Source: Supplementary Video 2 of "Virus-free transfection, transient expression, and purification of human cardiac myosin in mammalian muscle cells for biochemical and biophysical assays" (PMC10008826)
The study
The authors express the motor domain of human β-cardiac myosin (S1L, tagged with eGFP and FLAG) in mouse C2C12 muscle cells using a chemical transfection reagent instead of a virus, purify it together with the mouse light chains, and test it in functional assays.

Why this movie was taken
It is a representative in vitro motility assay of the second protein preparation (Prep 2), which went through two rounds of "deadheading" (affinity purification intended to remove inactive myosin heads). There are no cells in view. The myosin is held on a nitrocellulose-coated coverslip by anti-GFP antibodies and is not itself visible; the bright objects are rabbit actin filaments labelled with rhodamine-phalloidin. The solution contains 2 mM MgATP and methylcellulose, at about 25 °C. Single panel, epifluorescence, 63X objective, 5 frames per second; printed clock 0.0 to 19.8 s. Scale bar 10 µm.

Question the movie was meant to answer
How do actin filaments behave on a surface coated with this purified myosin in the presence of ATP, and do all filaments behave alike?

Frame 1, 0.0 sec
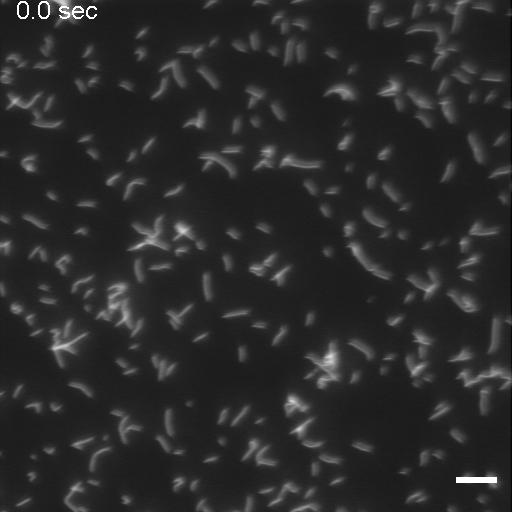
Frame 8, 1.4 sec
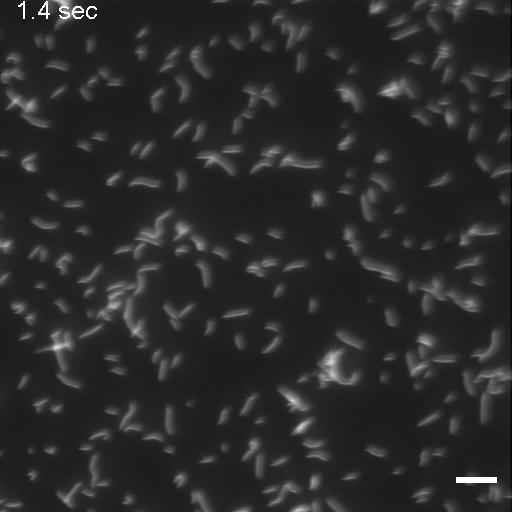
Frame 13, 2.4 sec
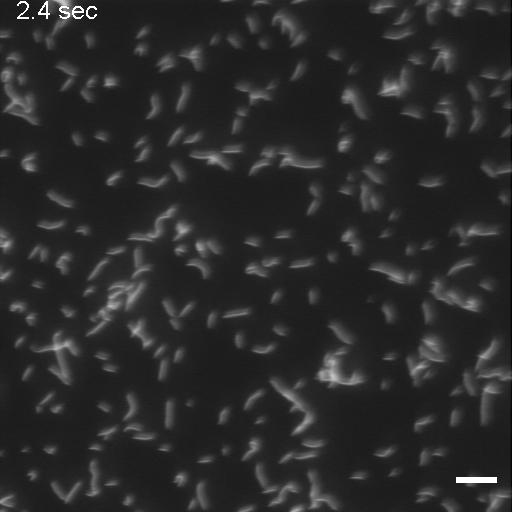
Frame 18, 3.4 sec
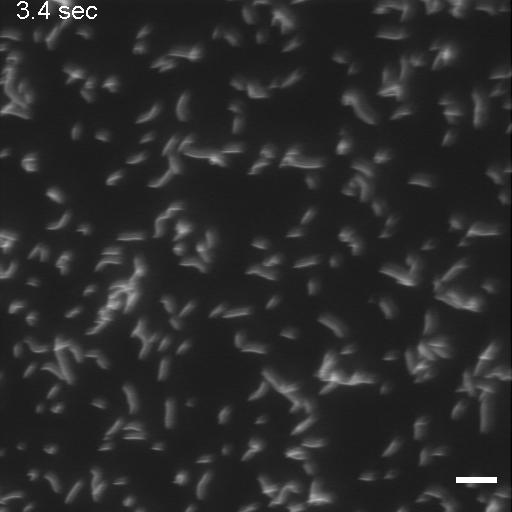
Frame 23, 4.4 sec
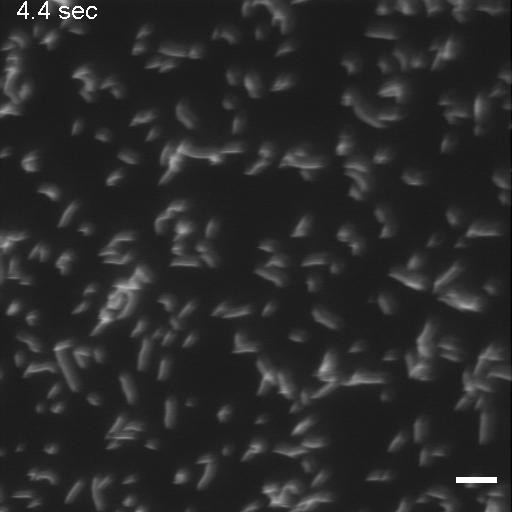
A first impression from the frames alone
A patch about 15–20 µm across stays free of filaments for the whole movie. Seen: no sampled frame shows a filament crossing the middle of this area, although its rims are busy at every time. At the ~2 µm/s in the notes, a runner would need several seconds to cross, so the sampling should have caught one. The filaments around it are replaced many times, which makes a chance gap less likely. Inference: this may be a local defect in the anchored-myosin carpet (poor nitrocellulose, antibody or myosin coverage, or a surface blemish), so 'surface coated with myosin' may not be uniform. The notes discuss motor-poor patches only as a cause of stalling, not as a lasting void.

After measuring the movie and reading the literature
Empty patch is probably a chance gap
A dark patch of about 19 by 16 µm really is not crossed by any actin filament for 20 seconds, but simulated randomly gliding filaments often leave one gap that large, so this movie gives no good reason to infer a hole in the myosin coating, although it cannot exclude one.

The question is whether a dark patch near the centre of the field marks a hole in the myosin carpet. The direct tests, eGFP or rigor actin in the same field, cannot be run from the movie, so the cause remains inferred.

What is seen: in 100 of 100 frames an area of 19 by 16 µm stays at background and no dim filament crosses its core. It survives the focus change near frame 37.

Two parts of the description need correcting. The patch is not special: another void holds a slightly larger empty circle, and three voids besides it exceed 150 µm². Nor was its rim heavily used: 18 tracked pieces came within 4 µm, 5 stationary, and only 3 ever moved inward faster than 1 µm/s. Two filaments glided at about 2 µm/s along and out of its lower margin, so working motors reach that far.

Chance leaves such gaps often. In simulations of independent filaments with the observed number, lengths, persistence and stop-and-go speeds, a circle this large appeared in 39% of 300 fields and a void of this area in 66%. Over published and measured path persistence and two speed settings the ranges are 14-45% and 19-73%. The reader's argument fails because the field offers many places for a gap, a third of track windows are nearly stationary, and movers keep their direction over ten micrometres or more.

Some results go against chance. Two voids this large together occur in 11% of runs at the best setting and 0-3% with faster speeds. In the in-focus frames the second-largest circle was matched in 0-3% of 70 runs. These are uncorrected for many comparisons, but they keep a defect alive. A third adverse result, that this circle rarely survives simulations started from frame 1, is uninformative: simulated chance voids behave the same. Power is limited too. Planted holes of 16 µm or more are found, but holes of 12-15 µm, the size of this patch's inscribed circle, are missed at the best setting.

Movie S1, with fewer and slower filaments, has larger voids at other positions, which excludes a fixed optical spot.

The paper reports velocity and motile fraction (Fig. 3), says motor density was not measured, and its other figures do not bear on this. Searches found no analysis of such gaps. I conclude that this is probably an ordinary sampling gap of one 20 s movie, with a small surface defect possible but not shown.

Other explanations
1. Local motor-poor defect in the nitrocellulose, antibody or myosin carpet (about 18%). For: the excess of second-ranked voids. Against: the largest void alone is ordinary; fast gliding at the rim; few inward runners, so the interior was hardly challenged. Power: planted empty discs of 16 µm or more are always flagged at x1.3, but 12-15 µm discs only at the false-alarm rate (3%); at x1.6, 14 µm or more are flagged. This patch's inscribed circle is 12.2 µm, so a defect of its own size cannot be told from chance. 
2. Stalled or trapped filaments along the rim reduce entry (a contributor, not separable). For: 35% of one-second track windows are below 0.3 µm/s, 5 of 18 rim tracklets stationary. It acts field-wide. 
3. Optical or camera dark spot (<2%): background equals that of other voids, and S1 has voids elsewhere. 
4. Filaments present but too dim (<2%): core maximum projection is at background.

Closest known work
Nearest opened: PMC10008826 (source; passages): same assay and movie, gives mean velocity and 69% motile fraction for Prep 2, no voids, density not measured. 
PMC6494787 (opened, passages): dead-head removal on nitrocellulose and TMCS; discusses motor density and velocity; passages read describe no lasting empty patches. 
PMC8866476 (opened, passages): quotes actin-myosin path persistence of about 0.01 mm, which I used as a sensitivity case; otherwise about microtubules. 
PMC11445438 (opened, word search only; no match). 
What is left as new: nothing beyond a void count for this field. No paper found in five searches analyses such gaps; that patchy motor coating can occur is established knowledge, not traced to a paper here.

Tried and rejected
Scattering tracklet footprints at random gave P=0 in both movies but predicts 88% coverage against 65% observed, because it breaks clumps and crossings into independent pieces; invalid null. Whole 3D components as units: 98% of pixels join in one; unusable. Survival from frame-1 positions looked adverse but proved normal for a chance void chosen after the fact. Speed uncertainty, probably from defocus blur before frame 38 and under-sampled fast tracks (inference), is handled by giving ranges.

